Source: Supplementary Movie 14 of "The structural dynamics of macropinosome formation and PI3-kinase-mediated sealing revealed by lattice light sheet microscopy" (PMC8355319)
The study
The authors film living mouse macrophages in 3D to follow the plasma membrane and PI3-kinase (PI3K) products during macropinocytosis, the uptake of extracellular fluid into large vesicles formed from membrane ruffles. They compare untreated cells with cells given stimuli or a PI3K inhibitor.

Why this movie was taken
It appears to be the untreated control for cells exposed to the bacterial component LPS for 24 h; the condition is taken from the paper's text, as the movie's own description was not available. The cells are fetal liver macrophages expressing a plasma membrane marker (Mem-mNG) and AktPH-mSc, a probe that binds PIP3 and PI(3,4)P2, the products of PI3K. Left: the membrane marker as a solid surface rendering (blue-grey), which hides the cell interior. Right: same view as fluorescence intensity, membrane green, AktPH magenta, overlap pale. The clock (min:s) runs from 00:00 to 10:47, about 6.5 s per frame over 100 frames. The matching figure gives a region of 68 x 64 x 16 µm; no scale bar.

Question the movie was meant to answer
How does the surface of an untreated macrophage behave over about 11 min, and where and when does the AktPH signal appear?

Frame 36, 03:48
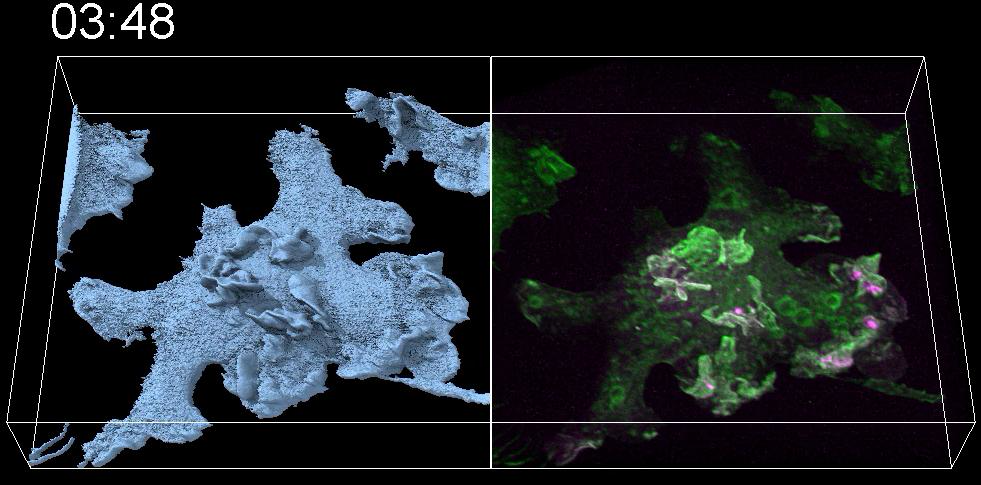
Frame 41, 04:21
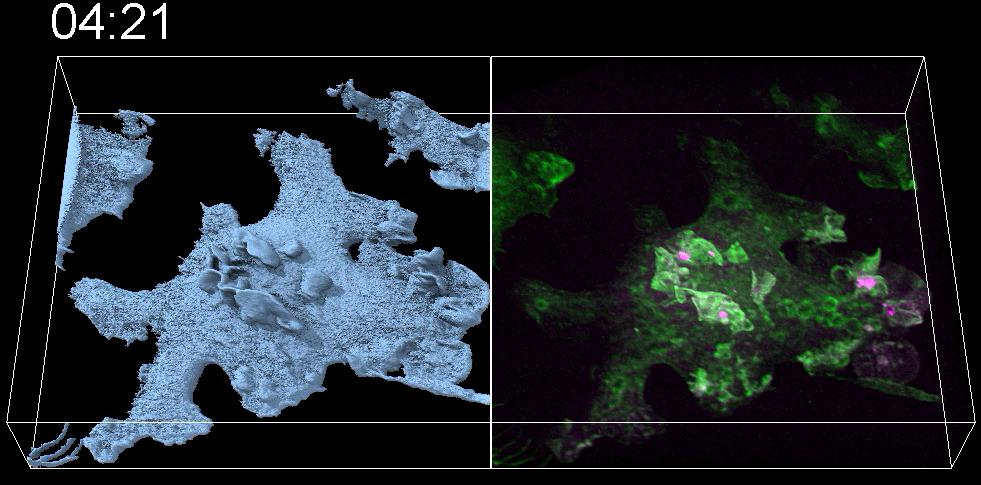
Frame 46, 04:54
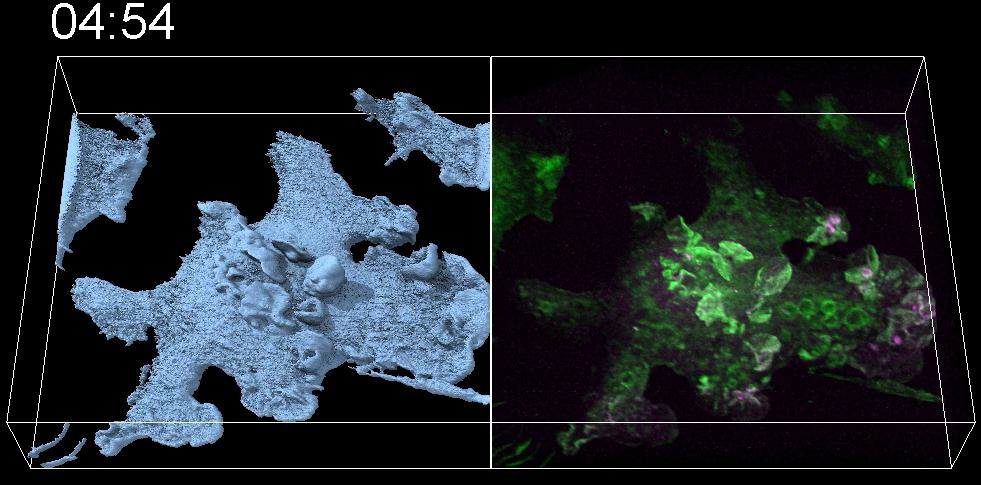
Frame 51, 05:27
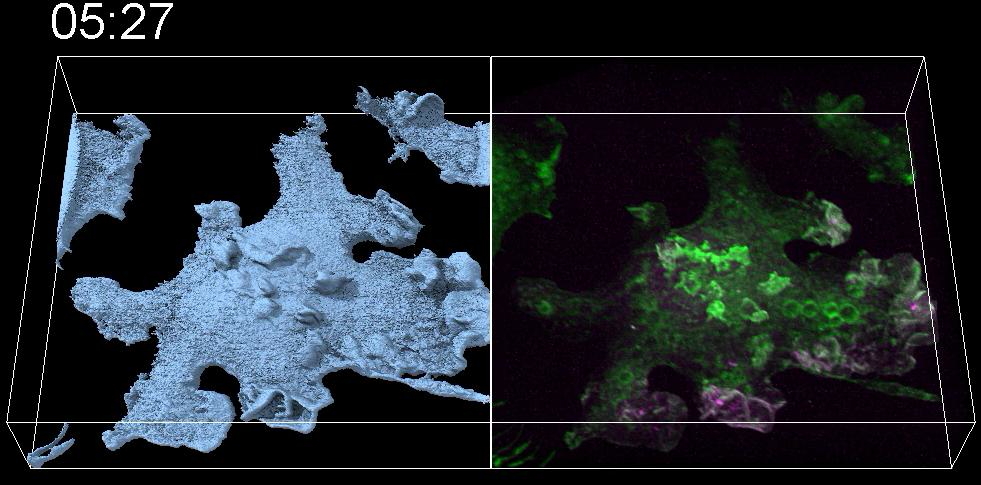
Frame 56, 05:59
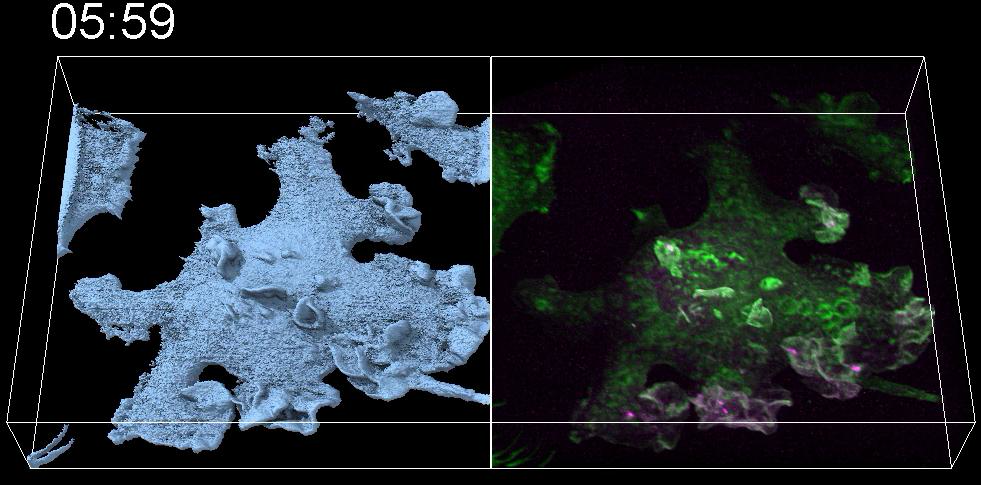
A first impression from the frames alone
Dorsal ruffling waxes and wanes in bursts, with a recovery time of roughly two minutes. Seen: the central dorsal surface is crowded with tall ruffles near 04:34, almost cleared by 05:46-06:06, enclosed by large walls at 06:32-07:05, reduced to low knobs by 07:44-07:57, rebuilt into deep cups at 08:36-09:09, nearly flat at 09:42-09:48, and covered by tall sheets again at 10:47. An earlier quiet phase lies near 02:04-02:23. The notes treat each rise and fall separately. Together they look like a quasi-periodic cycle. Inference: actin/Rho-GTPase excitability with a refractory period, or depletion and recovery of a shared membrane or actin supply, could set the interval. Only about four cycles are visible in one cell, so chance clustering is possible.

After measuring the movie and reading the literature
Macrophage top-surface ruffles rise and fall in bouts
In one untreated macrophage, the crowd of membrane folds over the cell centre clearly thickened and thinned twice, with about 3.5 minutes between the two peaks, but that is too few to call a rhythm and no stable cycle was found in four other cells.

A resting macrophage throws up sheets of membrane on its upper surface and folds them down, sometimes trapping fluid. Do these sheets come at random or in spaced bouts?

First, the limits. This is one cell with two bouts that every measure of its membrane channel supports. Ruffle volume in 3D, longer recordings and actin or Rac1 reporters are not available, so the proposed cause is untested. The rhythm fails in the surface-relief trace (p 0.07-0.14), in 6 of 16 dorsal membrane measures, and no stable cycle appears in 4 of 4 other movies measured.

What is seen: bright folded membrane over the cell centre ranges from 14% to 29% of the area. Peaks near 4.5 and 8 min and a trough near 6.2 min appear in 16 of 16 measures, a trough near 2.8 min in 14, and an early peak near 1 min in only 4. Shuffled, partly blind scoring finds the same quiet phases near 2:20 and 5:40 and another near 9:50. Repeated frames and bleaching do not explain this. Rises take 1.5-1.7 min, which loosely fits 'recovery of two minutes'; the one robust peak-to-peak interval is about 3.5 min.

The first reader's finer cycle depends on what is measured. Of eight named phases, fixed-threshold membrane area agrees with 4, relative-threshold area with 6 and relief with 6, and not the same ones. At 07:44-07:57 relief is low, as the reader saw, but membrane is high: tall thin walls have folded into dense knobs. Relief leads membrane by about 1.2 min, only weakly (r=0.44), and its last peak has no membrane peak after it.

Evidence for a rhythm should be stated too. Ten of 16 dorsal measures beat a simple random model, 4 of 4 in the full ellipse, and 2 of 9 in Movie 7 do so at 3.25-3.5 min. But the test was chosen after looking and the measures overlap. Synchrony across the dorsal surface was not shown (p=0.14, low power).

The likeliest account, inferred, is that a few large ruffles start near one another, fold down, and leave the surface briefly sparse. A simple trade of material with the margin is not supported; a lead by the bottom margin (r=0.84) rests on about two bouts.

The paper reports transient and migrating ruffle patches and counts macropinosomes, not ruffle timing. Recurrent dorsal ruffles with 5-6 min intervals are published for fibroblasts. What remains is a weak, single-cell hint of a known behaviour.

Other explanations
1. Excitable or refractory rhythm near 3.5 min. For: 10 of 16 dorsal measures in the main cell, 2 of 9 in Movie 7. Against: two robust peaks, mask dependence (smaller mask p 0.02-0.48), relief disagrees, Movies 1, 11 and 13 do not show it. About 20%; mechanism untested.
2. Shared membrane or actin supply. For: small negative dorsal-versus-rest correlation (-0.22); dorsal and margin -0.31 at zero lag. Against: total bright membrane also varies (CV 0.12, dorsal 0.18), so not a plain trade. About 7%; not tested by perturbation.
3. Patches moving in from the margin. For: bottom-margin area leads dorsal by about 1 min (r=0.84); LPS patches migrate. Against: other margin sectors r 0.2-0.5 at inconsistent lags; no continuous inward track in kymographs; 0.84 rests on about two bouts. May be part of the best explanation.
4. Rendering effect. For: relief and membrane traces disagree, so some claimed phases depend on shading and sheet shape. Against: crowding at 04:34 and clearing at 05:46 show in both panels. About 8% for the whole finding.

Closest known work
NEAREST, opened: PMC4289068. Circular dorsal ruffles on fibroblasts reappear periodically, typically every 5-6 min, recovery as short as 1 min, read as an active medium, with autocorrelation over 38 cells. Same: recurrent dorsal ruffling with a recovery time. Differs: fibroblasts, circular waves, many cycles. Left as new: only a suggestion, from one unstimulated macrophage, of recurring non-circular ruffle bouts.
PMC5902610 (opened): RAB35/PI3K-driven recurrent circular ruffles, about 20 min, fibroblasts.
PMC8375126 (opened, keyword passages): LLSM tracking of macrophage ruffles; calls ruffling continuous; no cycle in the passages returned.
PMC8355319 (source, opened): transient, migrating patches.
Abstracts only: PMC5481797 (bistable fronts of circular ruffles), PMC6705860 (microglial actin waves), PMC8042924 (Rac1-induced ruffles).

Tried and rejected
Isosurface roughness and speckle-free area as sole measure: render speckle and shadow; they disagree with the membrane channel. A check stopped on a one-pixel panel mismatch; redone in a check.
Unbiased ACF with p=0: replaced by biased ACF, fitted nulls and several masks.
Cross-correlation beyond about 2 min: too few cycles; values near 1 come from short overlaps.
Margins alone as a rhythm: 1 of 4 measures at p<0.05. Shared-supply trade: not supported.
Movie 15 not quantified; Movie 7 frames 75-84 excluded as mostly freeze frames.
No further test could be run within the call limit.

